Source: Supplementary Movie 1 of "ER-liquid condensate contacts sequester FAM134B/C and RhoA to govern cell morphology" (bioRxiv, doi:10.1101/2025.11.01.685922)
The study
The authors work in mouse pancreatic ductal adenocarcinoma (PDAC) cells on FAM134B, a receptor embedded in the ER membrane, and PRKAR1A, a cytoplasmic cAMP-binding protein known as a regulatory subunit of protein kinase A. They ask how the two proteins are related when cAMP is raised with forskolin.

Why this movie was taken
It is a photobleaching (FRAP) experiment on a focus containing both proteins. Live cells stably express mApple-PRKAR1A and EGFP-tagged FAM134B and were treated with forskolin (40 µM, 2 h). Only the mApple-PRKAR1A signal is shown, in greyscale: brighter means more unbleached mApple-PRKAR1A. The white circle marks the bleached area. Single-panel confocal time lapse with a printed clock: pre-bleach frames at 0-3 s, then a gap in which the circled area is bleached at full laser power, then post-bleach frames from 10 s to 49 s, at 1 s intervals. Scale bar 5 µm.

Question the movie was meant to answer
What happens to the mApple-PRKAR1A signal in the circled focus after bleaching, and over what time?

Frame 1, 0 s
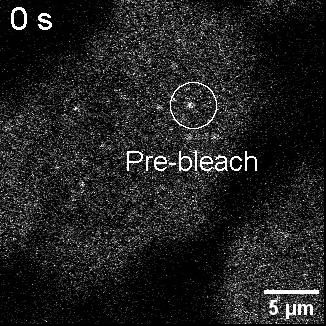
PRKAR1A is the type I regulatory subunit of protein kinase A: its dimers hold catalytic subunits inactive until cAMP binds and frees them. Forskolin drives adenylyl cyclase, so after 2 h these PDAC cells should have raised cAMP. In other cell types, this subunit gathers into liquid-like cytoplasmic condensates that rise with cAMP (PMC12289088). FAM134B is an ER-phagy receptor whose reticulon-type hairpins sit in and curve the ER membrane, and which can cluster there (PMC6542808). Its channel is not displayed, so its presence in the circled focus rests on the background.

Before bleaching, mApple-PRKAR1A occupies two pools: a dim, diffuse one filling the cell body and a neighbouring cell, and a few small foci scattered through it. The circled focus, roughly half a micrometre across, is the brightest of these, so PRKAR1A is locally concentrated there, though most of it is probably still dispersed.

The bleach will test how firmly the focus holds its PRKAR1A. Because the circle, about 4 µm wide, encloses the whole focus and surrounding cytosol, a return should come mainly from unbleached molecules arriving from outside and not from mixing within it, unless some fluorophores only went temporarily dark, as many fluorescent proteins can (PMC4169462). Fast return at the same spot would indicate exchange with the soluble pool; persistent loss would suggest stable binding or an aggregate.

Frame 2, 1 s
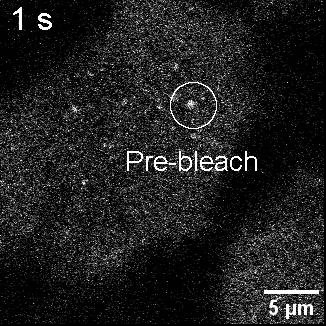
The circled focus keeps its PRKAR1A over this second: it stays the brightest spot in the cell and in essentially the same place, and its slightly broader outline is within the frame-to-frame noise. That persistence is informative, because a freely diffusing protein of this size would leave a half-micrometre spot within milliseconds. Something must therefore be holding PRKAR1A there, or recapturing it as fast as it escapes. Weak multivalent contacts within a condensate or binding to a clustered partner such as FAM134B could both do this, and a steady focus cannot tell rapid exchange from firm retention.

Several other foci in the same cell also persist with little displacement, so local concentration of PRKAR1A is not unique to the circled site. The faintest spots come and go, which at this signal level could be photon noise or small movements through the focal plane, so they are not evidence of assembly or dissolution.

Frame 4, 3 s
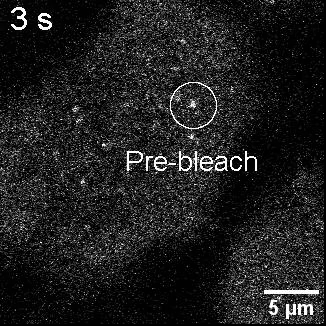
The circled focus holds its PRKAR1A through the last pre-bleach frame, so it lasts at least three seconds as a local accumulation. It wanders by up to about 0.4 µm at 2 s and is back within about 0.2 µm of its starting place at 3 s, which could be slight movement of an ER-attached or crowded structure, or just noise. PRKAR1A in the surrounding cytosol dims by less than a tenth and the focus itself does not dim, so imaging alone is bleaching little over this time, and a large loss in the circle after the pulse can be attributed to the bleach.

Elsewhere in the cell, the focus just outside the circle looks sharper and one on the opposite side fainter, but these changes are within the flicker seen earlier and do not show growth or dissolution.

The next frame comes only at 10 s. Soluble PRKAR1A could probably diffuse back into a 4 µm circle in about a second or less, so the cytosol may refill partly unseen; the focus's own brightness above that cytosol is the more telling measure of exchange.

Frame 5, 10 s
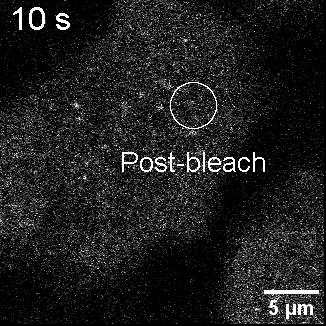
The bleach has removed most of the circled focus's fluorescent PRKAR1A, leaving at most about a fifth of its former excess over the cytosol. This faint hint near its former site is close to noise and could be residual signal or the first returning molecules. The structure itself may well still be there, filled with dark PRKAR1A: foci outside the circle persist, so a general loss of foci is unlikely, though a focal shift of this one is not excluded.

Cytosol inside the circle is already close to the level around it, and the cytosol for several micrometres outside has dropped by about a tenth, while the neighbouring cell has hardly changed. Bleached soluble PRKAR1A has therefore probably spread out of the circle as unbleached molecules moved in, during the unseen gap. The focus has not regained its excess over that cytosol, so its exchange probably lags behind diffusion and is limited by binding or retention. How long it has had to recover is uncertain, because the pulse's timing within the gap is not shown.

Several foci, including the now fainter one beside the circle, have shifted roughly 0.3-0.5 µm in a similar direction. The cell's outline has not moved with them, so this is more likely local movement of the cytoplasm or ER than drift of the whole cell.

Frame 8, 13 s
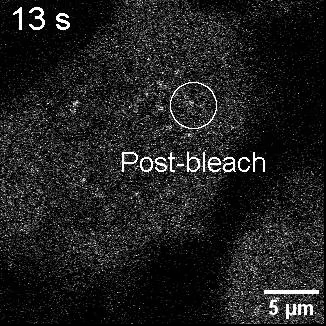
The focus is taking up fresh PRKAR1A. A small spot stands out again near its former site by 11 s, is clearer at 12 s, and remains at 13 s, though dimmer and more ragged. That last drop is within the flicker shown by unbleached foci, so it is not evidence of loss. The spot still looks weaker than before the bleach, so recovery appears partial.

Since the circle covered the whole focus, the returning fluorescent molecules most likely came from the soluble pool, replacing bleached PRKAR1A or adding to it. The neighbouring foci stay outside the circle, so none visibly moved in or fused. Return to focus of an incompletely bleached structure remains a weaker alternative.

Reappearance within seconds argues that the binding sites survived the bleach and that at least part of the PRKAR1A is mobile, unlike in a solid aggregate. It fits a liquid-like condensate, but also reversible binding to a stable FAM134B cluster.

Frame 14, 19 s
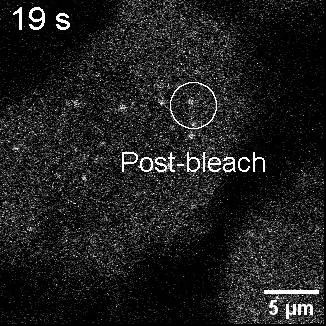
The circled focus goes on refilling with fluorescent PRKAR1A and now holds it persistently. A compact spot is present at the same site in every frame from 14 s, is strongest at 16 and 18 s, when it again ranks among the cell's brightest foci, and is dimmer but distinct at 19 s. That last dip is within flicker, so whether recovery has levelled off is unclear.

Exchange over several seconds is slower than free diffusion into so small a spot. PRKAR1A probably enters quickly but is delayed by repeated binding, either within a condensate or on clustered FAM134B. The neighbouring foci keep their places outside the circle, so fusion is unlikely to have supplied the signal, and steady reappearance at one site weakens the refocusing explanation.

Another focus becomes visible deeper in the cell at 18-19 s, and a faint spot appears inside the circle's edge at 19 s. Either could have assembled or moved into the focal plane.

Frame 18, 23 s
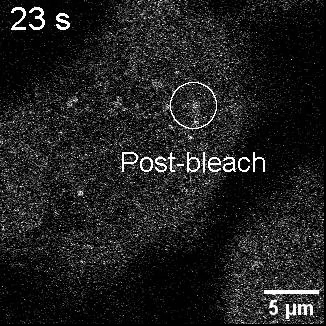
PRKAR1A remains concentrated at the circled site, but the circle no longer holds just one focus. The faint spot near the circle's edge at 19 s becomes a distinct second focus at 20 s, about 1.4 µm from the first. At 21-22 s two patches lie within a micrometre of each other; by 23 s the central signal is weaker and more diffuse, with a spot again nearer the edge. One mobile focus may have approached and retreated, but one-second sampling cannot establish its identity. There is no lasting merger to call fusion. Some signal in this interval could come from an incoming unbleached focus, although the central recovery by 18 s preceded it.

Other foci move too, each in its own way. An unbleached neighbour on the side facing the deeper cell creeps about 0.6 µm toward the circle, reaching its edge. Deeper in the cell, a focus that had stayed nearly still since before the bleach travels steadily about 1.4 µm in 4 s. Different directions and speeds rule out drift as the main cause. ER-linked or motor-driven movement is possible; microtubules and ER are not shown. The traveller's persistence suggests PRKAR1A can stay concentrated while the structure moves.

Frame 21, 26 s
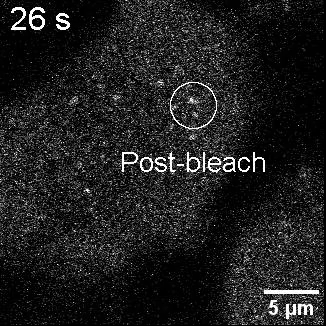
The circled focus is again strongly enriched in PRKAR1A: it is compact at 24 s and among the cell's brightest foci at 25-26 s. Its weak, diffuse look at 23 s was therefore transient, probably noise or a small shift in focus, and not loss of the structure. A second, dimmer focus lies about 1.3 µm away from 24 to 26 s, so the two are separate bodies that do not merge here. This weakens the idea that an incoming focus supplied the central recovery. The second could be another bleached focus refilling or an unbleached arrival.

Exchange with the soluble pool remains the simplest source for the central focus, and its PRKAR1A-binding capacity clearly outlasts the bleach. Whether recovery has levelled off cannot be judged through this flicker.

The deeper travelling focus moves another 0.7 µm or so, more slowly and after turning sharply, while staying compact. The unbleached neighbour that was creeping toward the circle now lies at its edge, whereas the one on the cell-margin side hardly moves. Such mixed behaviour again argues against drift and suggests that different foci are tethered or transported differently.

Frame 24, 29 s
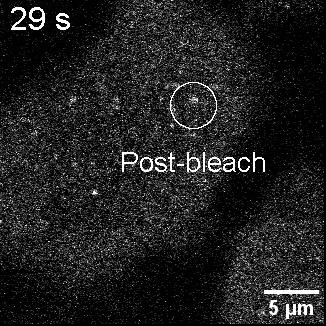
The circled focus keeps its recovered PRKAR1A: it is distinct in every frame from 27 to 29 s, within about 0.3 µm of one place and among the cell's brightest foci. Its slightly looser, dimmer look at 29 s is within flicker. With no clear rise since about 25 s, recovery may be nearing a plateau, where entry of fluorescent PRKAR1A roughly balances exit, though the noise could hide a slow gain.

The dimmer second focus inside the circle is barely detectable at 27 s and absent by 28 s, without visibly joining the central one. It may have dispersed or left the focal plane. The unbleached neighbour that had been creeping in now sits just inside the edge on the other side, about 1.9 µm from the central focus. A second faint, elongated patch outside creeps about 1 µm toward the circle but stays more than 2 µm from the central focus. Neither is feeding it.

The deeper focus travels another 0.7 µm or so and stays compact while the circled one holds its place, again suggesting different tethering or transport.

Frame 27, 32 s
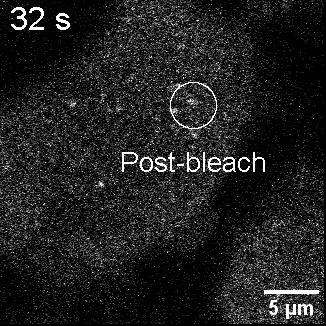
The circled focus still holds its replenished PRKAR1A but shows no net gain, which favours the plateau suggested at 29 s. It is compact and among the cell's brightest foci at 30 s, then broader and dimmer at 31-32 s without leaving its site. One or two frames of spreading fall within the earlier flicker, so they do not show dissolution, although a slight tilt or focal shift of an ER-linked structure could contribute.

A second focus is distinct just inside the circle's edge at 32 s, about 1.8 µm from the central one. It is most likely the unbleached neighbour that crept in over the preceding seconds, not the one lost by 28 s, which lay on another side. It remains separate, so it is not supplying the central signal. The faint elongated patch outside advances almost another micrometre, up to the circle's edge.

The deeper focus travels another 0.9 µm or so and stays compact, but turns again. Since 18 s it has covered about 4 µm of path for a net displacement of under 2 µm. Nearly straight runs of a few seconds joined by sharp turns would suit bursts of motor-driven transport or movement with an organelle, though neither is shown.

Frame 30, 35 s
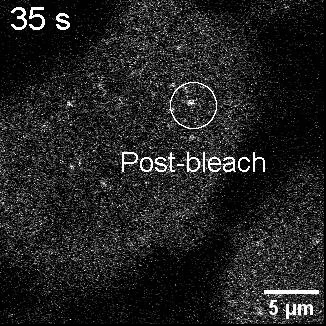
The circled focus holds its replenished PRKAR1A at the same site, and its binding sites still appear intact. It is compact at 33 s, looser at 34 s, then compact and the brightest focus in the cell at 35 s, so the spreading at 31-32 s was transient and not the start of dissolution. These swings match the earlier flicker, so the gain since 32 s is not firm evidence of further filling. A plateau remains the better reading, with PRKAR1A probably still entering and leaving in near balance.

The unbleached focus that had crept in stays at the circle's edge and weakens at 33-34 s without approaching the central one. The faint patch that was waiting at the edge crosses it by 34-35 s and comes within about 1.4 µm of the central focus. Neither touches it, which again leaves exchange with soluble PRKAR1A as the simplest source of recovery.

The deeper travelling focus has nearly stopped, advancing only about 0.3 µm. Such a pause after a run would suit intermittent transport or tethering, though neither is shown.

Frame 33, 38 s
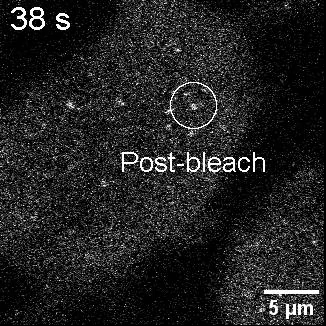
The circled focus keeps its replenished PRKAR1A while its surroundings shift, consistent with the plateau: it is elongated at 36 s, lies beside a fainter patch about 0.9 µm away at 37 s, and is compact again at 38 s without being clearly brighter than at 35 s. By then the fainter spot is about 1.3 µm away. A small piece pulling off would look similar, but a faint focus was advancing from the circle's edge over the preceding seconds, so an unbleached arrival passing close is more likely. No lasting merger occurs, though the two may touch at 36-37 s, so a small transfer of PRKAR1A cannot be excluded.

The central focus ends about 0.4 µm from its 35 s position, while the neighbour on the cell-margin side of the circle shifts the other way and deeper foci barely move. Whole-cell drift therefore does not explain it; slight local movement, perhaps of underlying ER, or noise in locating so small a spot could.

PRKAR1A also stands out in small spots at and just outside the circle's edge by 38 s. Assembly there cannot be distinguished from arrival or refocusing. The deeper traveller remains paused, and its brief brightening at 36-37 s does not last.

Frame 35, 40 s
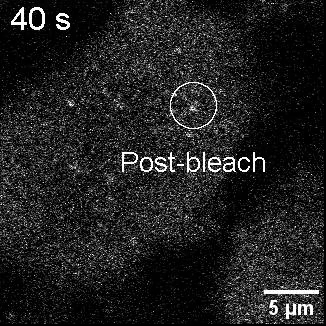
The circled focus retains its replenished PRKAR1A, with no sustained gain, so the plateau still holds. It looks broader and bright at 39 s, then at 40 s has a small core in a looser surround; this is within earlier flicker and does not show growth or dissolution. The fainter spot that lay nearby at 38 s is indistinct by 39 s without visibly joining it, as are most of the small spots around the circle's edge, so none can be credited with supplying the central signal.

Several unbleached foci elsewhere in the cell also look fainter at 40 s. A slight focal change or photon noise could explain this, and it means the circled focus should be judged against them: it is still among the cell's brightest.

The deeper traveller seems to have left its pause, moving about 0.6 µm while fading. If it is the same focus, stop-and-go movement would fit intermittent transport or tethering, but its faintness makes this tentative.

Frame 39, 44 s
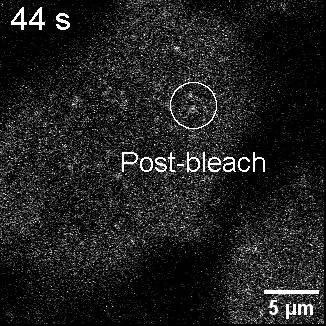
The circled focus holds PRKAR1A at its recovered level, with no lasting gain since 40 s, so the plateau stands. It is loose at 41 s, compact and bright at 42-43 s, then dimmer at 44 s. An unbleached focus deeper in the cell also dims at 44 s, so this last drop is more likely noise or a slight focal change than PRKAR1A leaving.

A second, fainter patch of PRKAR1A lies beside it, uncertain at 41 s and clear from 42 to 44 s, about 1.1-1.4 µm away. It sits where the focus that advanced from outside the circle was last seen, so it is probably that unbleached arrival, dimly visible again. The two do not merge.

Two deeper foci each move about 0.4-0.5 µm toward the circled region while the circled focus stays put. Shared local movement, perhaps of cytoplasm or ER, fits better than whole-cell drift. Neither is the earlier traveller, which is now faint and appears to inch further in the same general direction.

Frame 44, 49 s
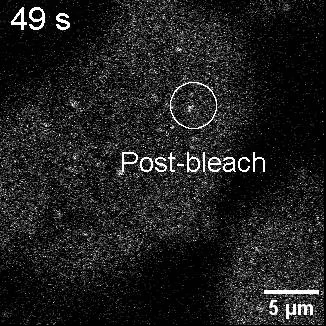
The circled focus ends the movie still enriched in PRKAR1A, so its binding capacity outlasted the bleach by about 40 s. It is compact from 45 to 49 s, moves no more than about 0.2 µm net, and is again among the cell's brightest foci. Its dimness at 44 s was therefore transient, as was that of the unbleached focus across the cell, which is bright again at 45 s. The fainter companion patch becomes indistinct after 44 s, with only a hint at 49 s, and does not visibly merge.

Overall, the focus lost most of its signal, had regained about half of its former excess over the cytosol by 11-13 s and roughly three quarters by 16-20 s. It showed no clear net gain after about 25 s, hovering near 0.6-0.9 of the starting excess and ending near 0.7. Much of its PRKAR1A is therefore probably mobile, exchanging with the soluble pool over seconds, unlike a solid aggregate. A liquid-like condensate fits, but so does reversible binding to clustered FAM134B; flicker leaves the exact recovered fraction uncertain.

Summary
PRKAR1A, the cAMP-binding regulatory subunit of protein kinase A, is split in these forskolin-treated PDAC cells between a diffuse cytosolic pool and a few small foci that hold it at higher concentration. The circled focus, which the background says also contains FAM134B, kept its PRKAR1A steadily from 0 to 3 s. By 10 s the bleach had removed most of its excess fluorescence, while the cytosol had already largely evened out between circle and surroundings, and for several micrometres around was about a tenth dimmer, as expected if bleached soluble molecules spread out. Fluorescent PRKAR1A returned to the site to about half of its former excess by 11-13 s and about three quarters by 16-20 s, with no clear net gain after about 25 s, remaining to 49 s. The binding sites therefore probably survived the bleach, with dark molecules leaving and unbleached ones entering over seconds. That is slower than free diffusion, so binding or retention inside the focus probably limits exchange. Meanwhile, some other foci travelled through the cytoplasm and stayed compact, and two unbleached ones crept into the bleached circle without lastingly merging with the central focus.

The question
The circled focus loses most of its visible mApple-PRKAR1A excess and regains about half of it within 1-3 s of the first post-bleach frame and about three quarters within 6-10 s; it then fluctuates between roughly 0.6 and 0.9 and ends near 0.7. The 3 s and 10 s frames show the loss, 11-13 s the first return, 16-18 s and 25-26 s strong recovery, and 38 s and 49 s its persistence. The half-time is therefore a few seconds, but only roughly: the pulse time is hidden, and flicker, small movements and nearby foci blur the curve. In MIN6 β cells, cAMP-induced condensates of the same subunit recovered to 0.64 with a half-time of about 4.6 s (PMC12289088), so this focus behaves similarly. In the paper's companion movie of another cell, a bleached FAM134B focus did not regain a lasting excess by 49 s, so PRKAR1A probably exchanges on a FAM134B cluster that is itself nearly fixed. Mobile PRKAR1A fits a liquid-like condensate but does not prove one, since reversible binding to such a cluster would also recover, and fluorophores waking from a reversible dark state could add a little (PMC4169462).

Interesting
First, one unbleached focus deeper in the cell sat nearly still until about 18 s, then covered about 4 µm of path by 32 s in short, nearly straight runs with sharp turns, for a net shift of under 2 µm, and paused; the circled focus stayed within a fraction of a micrometre. Some foci may ride on moving ER or motors while others are tethered, as some P-bodies are to ER (PMC10088059). I am fairly confident of the movement, not its cause; imaging ER and microtubules together, with and without nocodazole, would test it.

Second, fainter foci appeared at three different places inside the bleached circle. The one at 20-27 s has no clear origin. The one at the edge around 28-35 s, and the one close to the centre around 36-38 and 42-44 s, can be followed in from outside, so they are probably unbleached arrivals. Central recovery came before either, and neither merged lastingly; failure to fuse could mean ER anchoring. Confidence is moderate for the arrivals and low for the anchoring; fast volumetric imaging with both channels would help.

Third, cytosol evened out before the focus refilled, suggesting retention by binding. Confidence is moderate, because the gap hides the start. Faster FRAP, comparing full with half-focus bleaching and FAM134B-depleted cells, would separate binding to FAM134B from internal condensate mixing.

